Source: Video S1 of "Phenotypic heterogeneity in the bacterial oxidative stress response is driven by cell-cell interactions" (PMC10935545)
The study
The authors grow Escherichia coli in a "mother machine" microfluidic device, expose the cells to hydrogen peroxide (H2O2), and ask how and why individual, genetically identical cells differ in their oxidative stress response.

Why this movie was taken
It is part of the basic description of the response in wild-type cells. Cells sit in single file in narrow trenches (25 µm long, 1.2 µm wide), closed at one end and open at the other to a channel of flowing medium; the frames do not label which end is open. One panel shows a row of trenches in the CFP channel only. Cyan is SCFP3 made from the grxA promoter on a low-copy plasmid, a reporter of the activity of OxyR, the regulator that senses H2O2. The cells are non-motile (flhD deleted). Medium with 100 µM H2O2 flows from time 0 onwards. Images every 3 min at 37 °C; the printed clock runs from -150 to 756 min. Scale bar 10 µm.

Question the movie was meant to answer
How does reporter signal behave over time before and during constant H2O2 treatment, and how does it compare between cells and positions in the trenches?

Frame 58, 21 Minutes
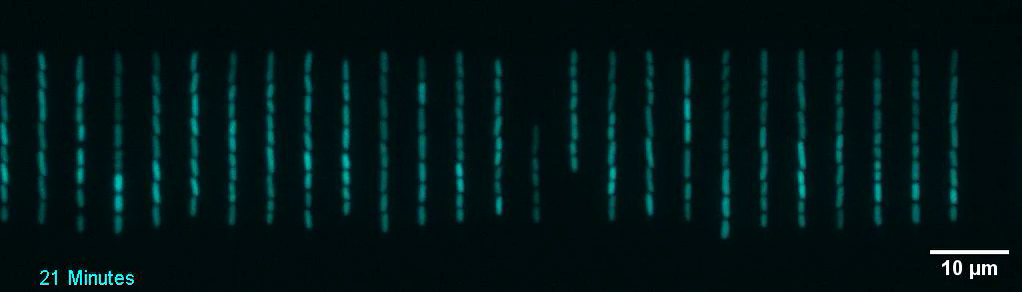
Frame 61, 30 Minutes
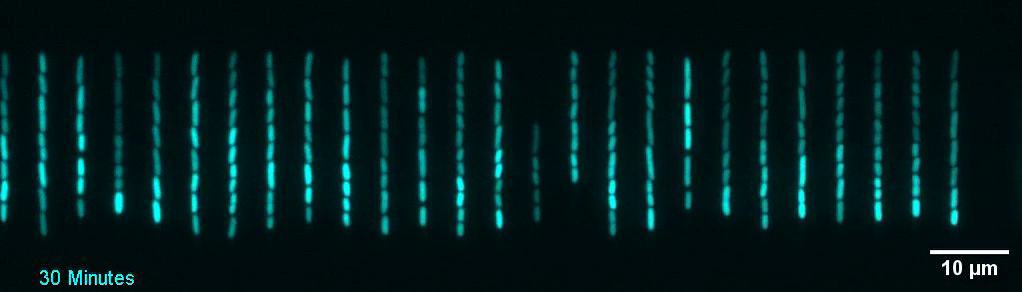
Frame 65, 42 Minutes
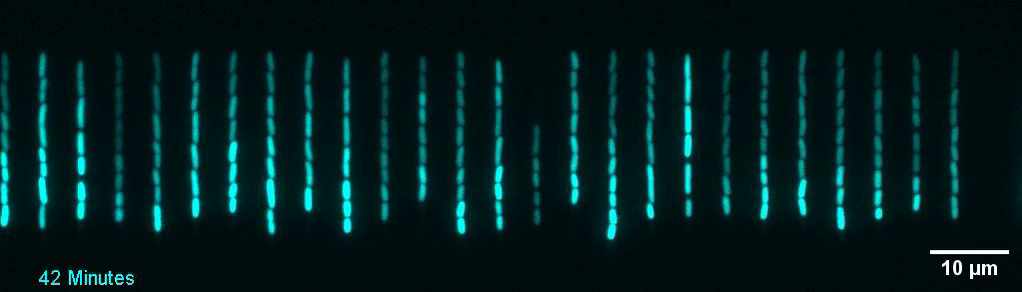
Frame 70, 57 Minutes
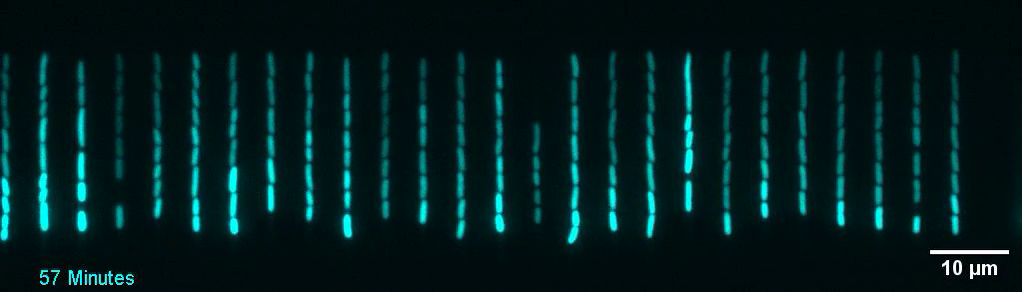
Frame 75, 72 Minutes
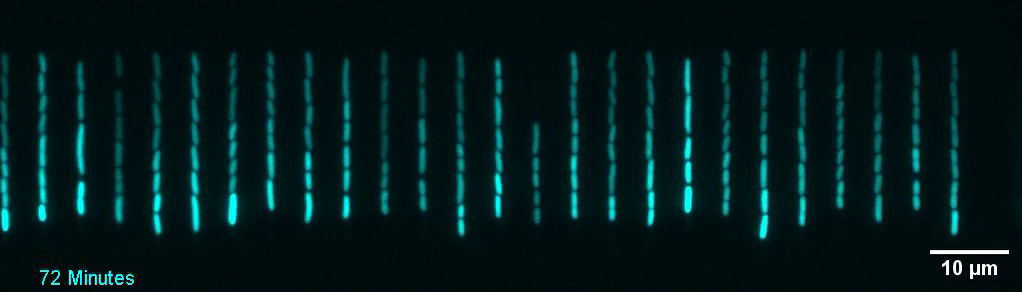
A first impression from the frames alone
Recessed, brighter-at-depth files also have straight, well-separated cells, whereas seated files pack in a zigzag. Frames: after about 130 min the recessed files tend to hold straight, in-line cells with clear dark intervals and a shallower SCFP3 gradient, while many seated files have tilted, zigzag cells and dim inner ends. The brightness association already appears at 21 to 42 min, when several slightly recessed files are among the brightest at depth, so the recess is not only a product of chronic H2O2. Inference: the files may differ in mechanical or transport state, such as cells filling the width differently, an obstruction at the closed end, or medium passing more easily along loosely packed cells. Packing could then set H2O2 penetration as well as scavenger number. The notes record recess and brightness but not this packing difference. The association is loose.

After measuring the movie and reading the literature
Recessed bacterial files are straighter, spaced and brighter
In one movie, up to eight of 26 trenches at some time hold a row of bacteria that stands back from the closed end, is straight and spaced instead of zigzag, and shows about 1.8 times the displayed stress-reporter signal in its deepest cell; why is not known.

In a mother machine, descendants of one bacterium fill a dead-end trench in single file. The paper shows that outer cells shield inner ones from H2O2. The first reader saw that files not reaching the closed end look straighter, more spaced and brighter at depth, and proposed that packing sets H2O2 entry.

The tests that would decide the cause, a tracer dye or a measurement of H2O2 or force, cannot be run on these movies. The straightness link also failed to repeat in two of two testable movies, which had few recessed files and no CFP.

In this movie the association is real. In frames 150-200, six recessed files had straighter junctions than seventeen seated files (0.50 vs 1.82 px), wider gaps and brighter innermost cells (106 vs 59 grey levels). It survives brightness matching and matching for cell number, though on file means recess is not significant once barrier length is removed (r = 0.25). The claimed brightness at 21-42 min is not significant.

The state changes with time. Three files switched from seated to recessed and a fourth re-entered the state; brightening came last in four of four, and straightening began at the innermost junction in three of four. In nine of nine compressions the zigzag returned and gaps closed. In four of four releases read frame by frame, the file recoiled 3-16 px in one frame as outer cells left. A rigid plug cannot do this. A less loaded file with a compressible filling can, but neither was measured.

Packing as the cause of brightness is not supported. Among sixteen seated files, more zigzag and smaller gaps go with brighter inner cells. Inner signal fell in seven of nine compressions but did not recover after release in any of six. Fewer neighbours remain a strong part of the explanation.

Figure 1A shows two of 23 trenches with the same look, unremarked. The source reports weaker shielding in wider trenches, and PMC5938360 reports tilt under pressure and sudden release. What is left as new is the recessed, spaced state and its switching, in at most eight later files of one field plus one early file that turned into a filament. An inherited surface state and material collecting at the dead end are both untested; phase contrast, dye penetration and staining of recessed lineages would separate them.

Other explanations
1. Fewer or shorter barrier (paper's mechanism), about 30% as the main cause of brightness: file-mean cell number vs brightness -0.86, barrier length -0.74; recess is not significant after regressing on barrier length (r=0.25, p=0.23). Against: matched-number and matched-length bins still differ.
2. Soft deposit or narrowing that builds up at the dead end, about 10%: apparent width 5.9 vs 6.3 px and file-mean width-brightness rho -0.87 fit; width is blur-limited.
3. Slower growth: 0.0141 vs 0.0154 per min, p=0.001 (8 vs 19 files); 8% is too little. About 5%.
4. Rigid plug or fixed trench defect: against it, 9 inward movements and 4 switches. About 3%.
5. Display saturation: against it, matched cells. About 2%.
6. Stress first, straightening second: brightening last in 4 of 4, but the reporter lags. About 5%.

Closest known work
PMC10935545 (source, opened): fewer or less dense neighbours give more response at depth. Left as new: recessed straight state, its switching and recoil.
PMC5938360 (opened, passages): E. coli in dead-end channels build pressure, tilt, and are suddenly released; friction limits growth. This already covers tilt under load and sudden release. Left as new: retreat from the closed end, spaced rows, and association with a stress reporter.
PMC7723297 and PMC8171120: abstracts in search only, not opened.

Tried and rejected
Went against the reading: early brightness not significant; step and gap have the wrong sign among seated files, and gap has a negative coefficient (-0.22) in the joint regression; recess not significant after barrier-length regression; no recovery of brightness after release in 6 of 6, and 2 of 9 compressions without a fall; file 24 not inner-first; file 11 recess-step +0.37, file 2 near zero; mmc3 gap sign opposite and mmc7 file zigzag. Automatic outward jumps: 14 of 27 are flicker in file 15; 15 of 27 coincide with loss at the open end against a base rate of 24%. The 9 compressions were chosen by eye, not blind. Rejected: saturation, rigid plug, dilution alone, tilt as graded cause.

